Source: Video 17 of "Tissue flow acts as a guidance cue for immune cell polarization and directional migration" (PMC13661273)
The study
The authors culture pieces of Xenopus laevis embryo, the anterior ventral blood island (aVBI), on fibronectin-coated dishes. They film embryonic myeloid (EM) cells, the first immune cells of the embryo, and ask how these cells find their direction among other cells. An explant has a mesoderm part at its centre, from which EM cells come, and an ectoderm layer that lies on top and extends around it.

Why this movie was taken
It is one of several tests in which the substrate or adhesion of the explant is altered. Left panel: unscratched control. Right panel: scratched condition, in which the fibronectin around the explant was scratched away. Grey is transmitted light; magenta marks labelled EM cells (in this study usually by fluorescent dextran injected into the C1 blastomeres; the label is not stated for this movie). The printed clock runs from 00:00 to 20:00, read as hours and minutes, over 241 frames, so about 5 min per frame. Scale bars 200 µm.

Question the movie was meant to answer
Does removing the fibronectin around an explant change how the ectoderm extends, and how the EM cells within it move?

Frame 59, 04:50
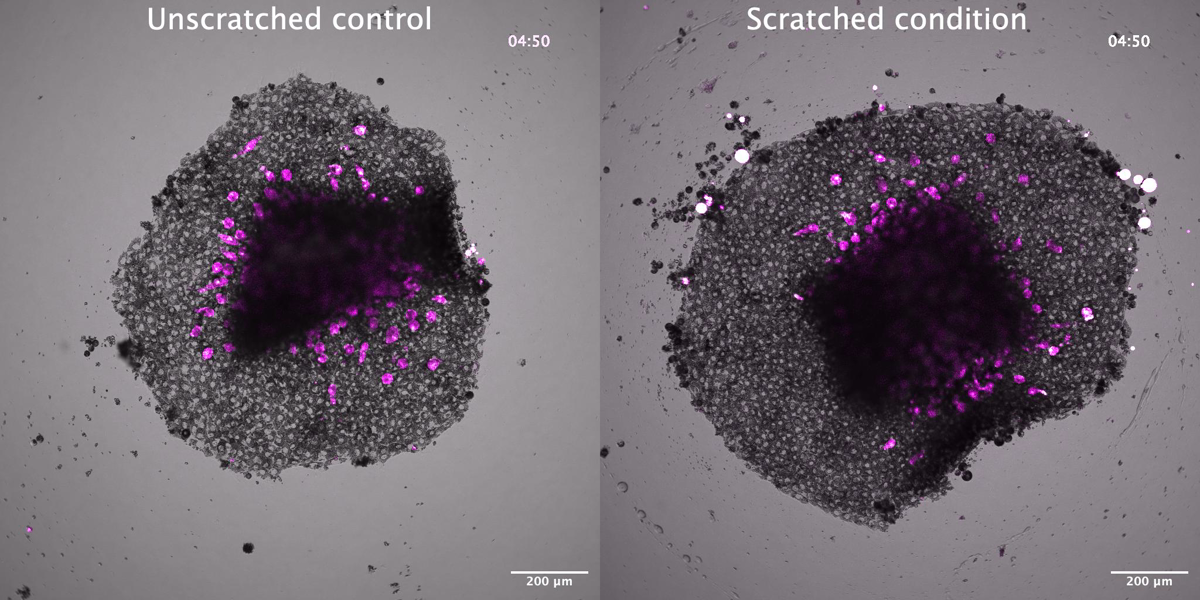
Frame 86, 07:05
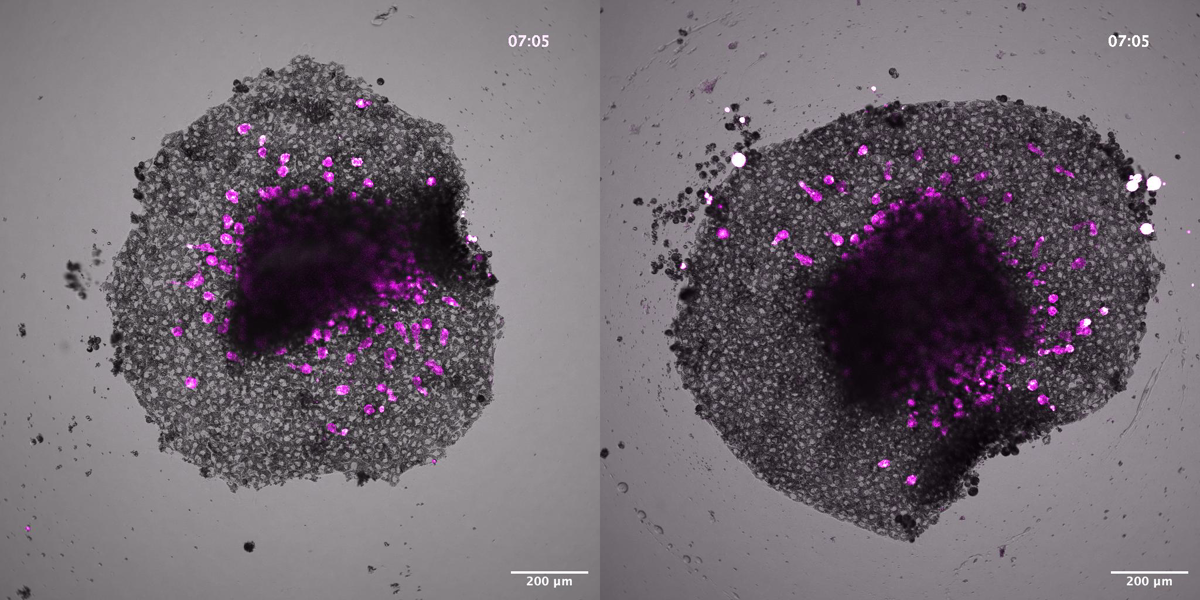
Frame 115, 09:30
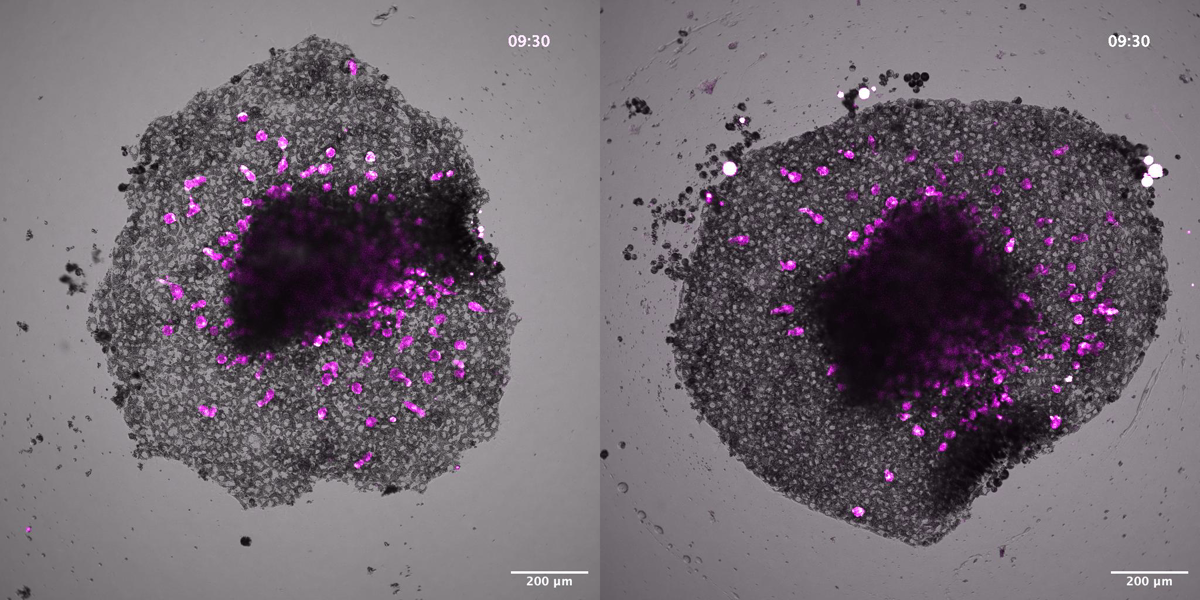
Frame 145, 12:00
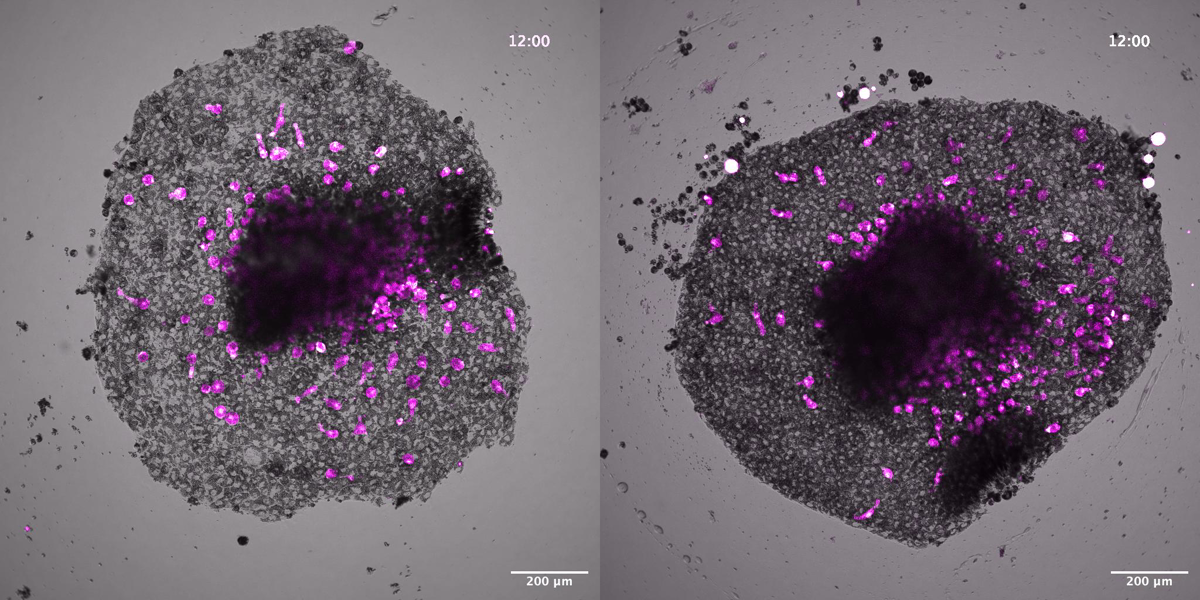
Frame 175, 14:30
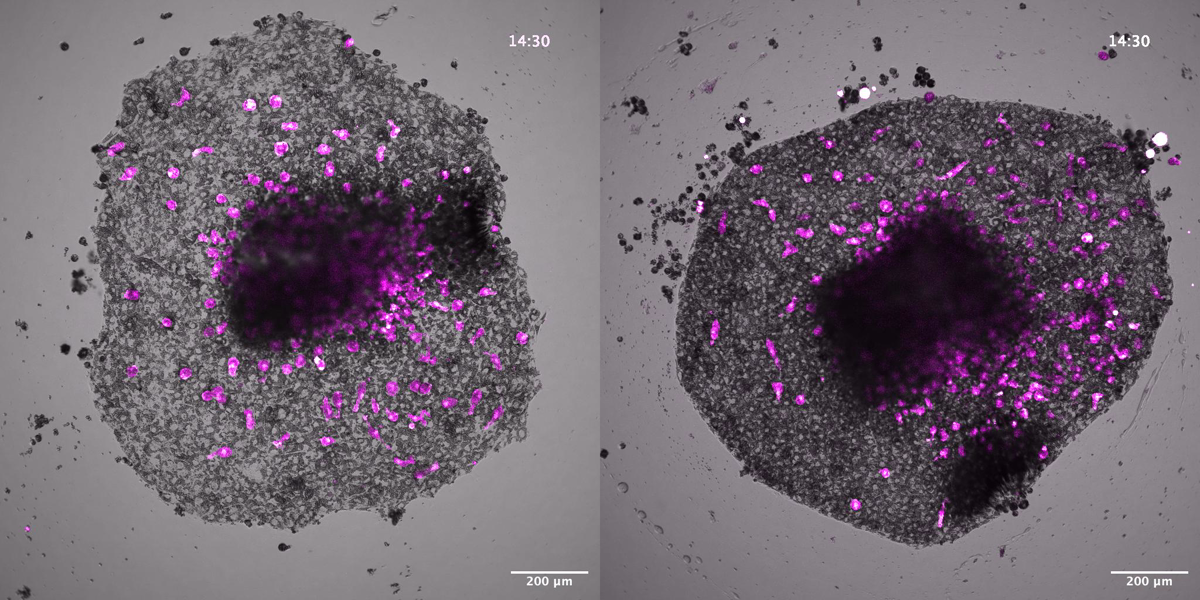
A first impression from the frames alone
EM cells keep advancing outward through an ectoderm whose edge has stopped. Seen: the upper and left scratched edge rests from about 03:00-04:30, yet individual EM cells later travel roughly 80-180 µm toward it. The notes' tracking puts EM drift at 12-14 µm/h in a sheet moving at 7 µm/h (07:05-09:30), and at 5-6 in a sheet moving at about 1 late on. Concurrent extension is therefore not needed for outward progress. Inference: the cells could follow a lasting cue laid down during early spreading, matrix made by the tissue itself, or repulsion from the crowd behind them.

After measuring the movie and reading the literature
Immune cells creep outward after sheet edge stalls
In one frog tissue piece whose upper and left edge had stopped spreading, young immune cells still drifted slowly outward (95 of 136 track segments), faster than the sheet beneath them, but in places where the sheet was nearly still the drift was small and uncertain and its cause was not tested.

Two limits come first. This is one scratched explant, and no movie tests the cause. The figure panel for this experiment could not be opened.

The reader saw embryonic myeloid (EM) cells advance toward an edge that had stopped. The stalled margin is real: from 4 to 20 h the upper and left edge moved about 20 µm or less, while the lower and lower-right edge moved 133-176 µm. But the ectoderm behind it did not stop at once: its outward flow fell from 7.8 to 4.1 to 2.7 µm/h and reached about 1 µm/h or less only after about 11 h.

EM cells kept moving outward: 95 of 136 track segments, and 83 of 136 relative to the sheet. The typical shift is small, median 12 µm; only 4 of 136 reached 80 µm. Relative to the sheet the flank gained 4.2 µm/h [2.4, 6.3] over 5-20 h, against 1.6 in control. Sheet carriage is thus about 28% of the advance here. The bias is uneven: 2 of 4 late sectors exclude zero, and the due-left one shows none.

Is concurrent flow unnecessary? The evidence is divided. Late in the flank, cells on sheet moving at least 2 µm/h gained 7.1; those on slower sheet 2.4 [-0.1, 4.8]; those on nearly still sheet 3.2 [0.6, 5.8]. This favours persisting local flow, which the reader named as refuting. Against that, relative drift does not fall over time as the sheet slows, and it is 4.2 [0.9, 8.1] where sheet creeps inward. In still patches the FAK-morpholino explant agrees (7.6 [2.7, 12.8]); dilute fibronectin is inconclusive.

Candidate causes were compared only by correlation. Spread from a dense source would give 1-1.5 µm/h by my estimate. EM cells move away from neighbours in the flank, yet isolated cells are the more outward. Flow three hours earlier does not predict drift in regression. The paper places fibronectin fibres in mesoderm.

The paper reports reduced persistence and speed after scratching, and its model half-saturates at 0.6 µm/h, so a creeping sheet need not be cue-free. In vivo, it reports that EM cells stop once constrained ectoderm stops.

Verdict: advance beyond sheet motion after a local edge stall is seen, in part of one flank; independence from local flow is not established. A modest case within the paper's own frame, with a possible weak second cue.

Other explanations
(a) Source effect alone (persistent random walk down a density gradient), 0.15. Expected about 1-1.5 µm/h (D about 130 µm²/h; gradient length 100 µm is my estimate). For: at 5-12 h drift decays to 0.8 [-1.9, 3.9] two hours after position is fixed. Against: at 12-20 h it stays 4.5 [0.1, 8.7], though velocity memory is gone by 30-45 min.
(b) Crowd repulsion, 0.15. For: movement away from EM neighbours 25-60 µm away, stalled flank 10.4 [4.4, 17.8]. Against: intervals include zero in rest (2.3 [-0.5, 5.0]) and control (1.2 [-1.1, 3.8]); cells with no neighbour within 60 µm are MORE outward, 7.3 [4.3, 10.5] versus 2.0 [0.4, 3.8]. In still patches 4.0 [0.1, 7.8] versus 0.9 [-1.2, 3.4]; in the rest of the panel 3.0 versus 4.3, no such order.
(c) Lasting cue from early flow, 0.08. For: still patches with past flow >=3 µm/h +4.6 [-0.1, 8.7] versus +1.2 [-1.6, 3.4]. Against: regression term for flow 3 h earlier -0.27 [-0.93, 0.39], and negative elsewhere.
(d) Matrix made by the tissue, 0.04: fibronectin fibres are reported confined to mesoderm; other matrix untested.
(e) Edge or self-made attractant, 0.08: the paper's apyrase, anti-CSF1R, washout and PTX tests argue against, not in scratched explants.
(f) Measurement bias, 0.05: PIV underestimates slow flow by up to 20%, focal planes may differ, identities may swap.

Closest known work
Nearest: PMC13661273 (source, opened). Same explants and perturbations; reports weaker but non-zero direction in perturbed explants and a model that saturates at very slow flow. Left as new: the sheet-relative outward drift measured after a local edge stall, in one flank of one scratched explant.
PMC4398973 (passages read): Drosophila embryonic macrophages disperse by contact inhibition. Same: dispersal of embryonic macrophages; differs: acellular cavity, no moving tissue sheet.
PMC5578429 (passages read): cells disperse from a colony in self-generated gradients. Same: outward bias from a source; differs: melanoma, LPA.
PMC3877381, PMC11165723, PMC8260996: search results only, not opened.

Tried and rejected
Simple carriage by the sheet as the main account: rejected for the stalled flank (about 28% of the advance). Stage drift and spliced frames: corrected or absent. Whole-panel translation: rejected, outward bias on opposite sides. Past-flow memory: no support. Neighbour repulsion as sole cause: isolated cells are the most outward in the flank. Source spread alone: too small late by estimate. The printed model is used only qualitatively because it overpredicts speed. Mask area was not relied on, because debris joins the edge. A check failed.

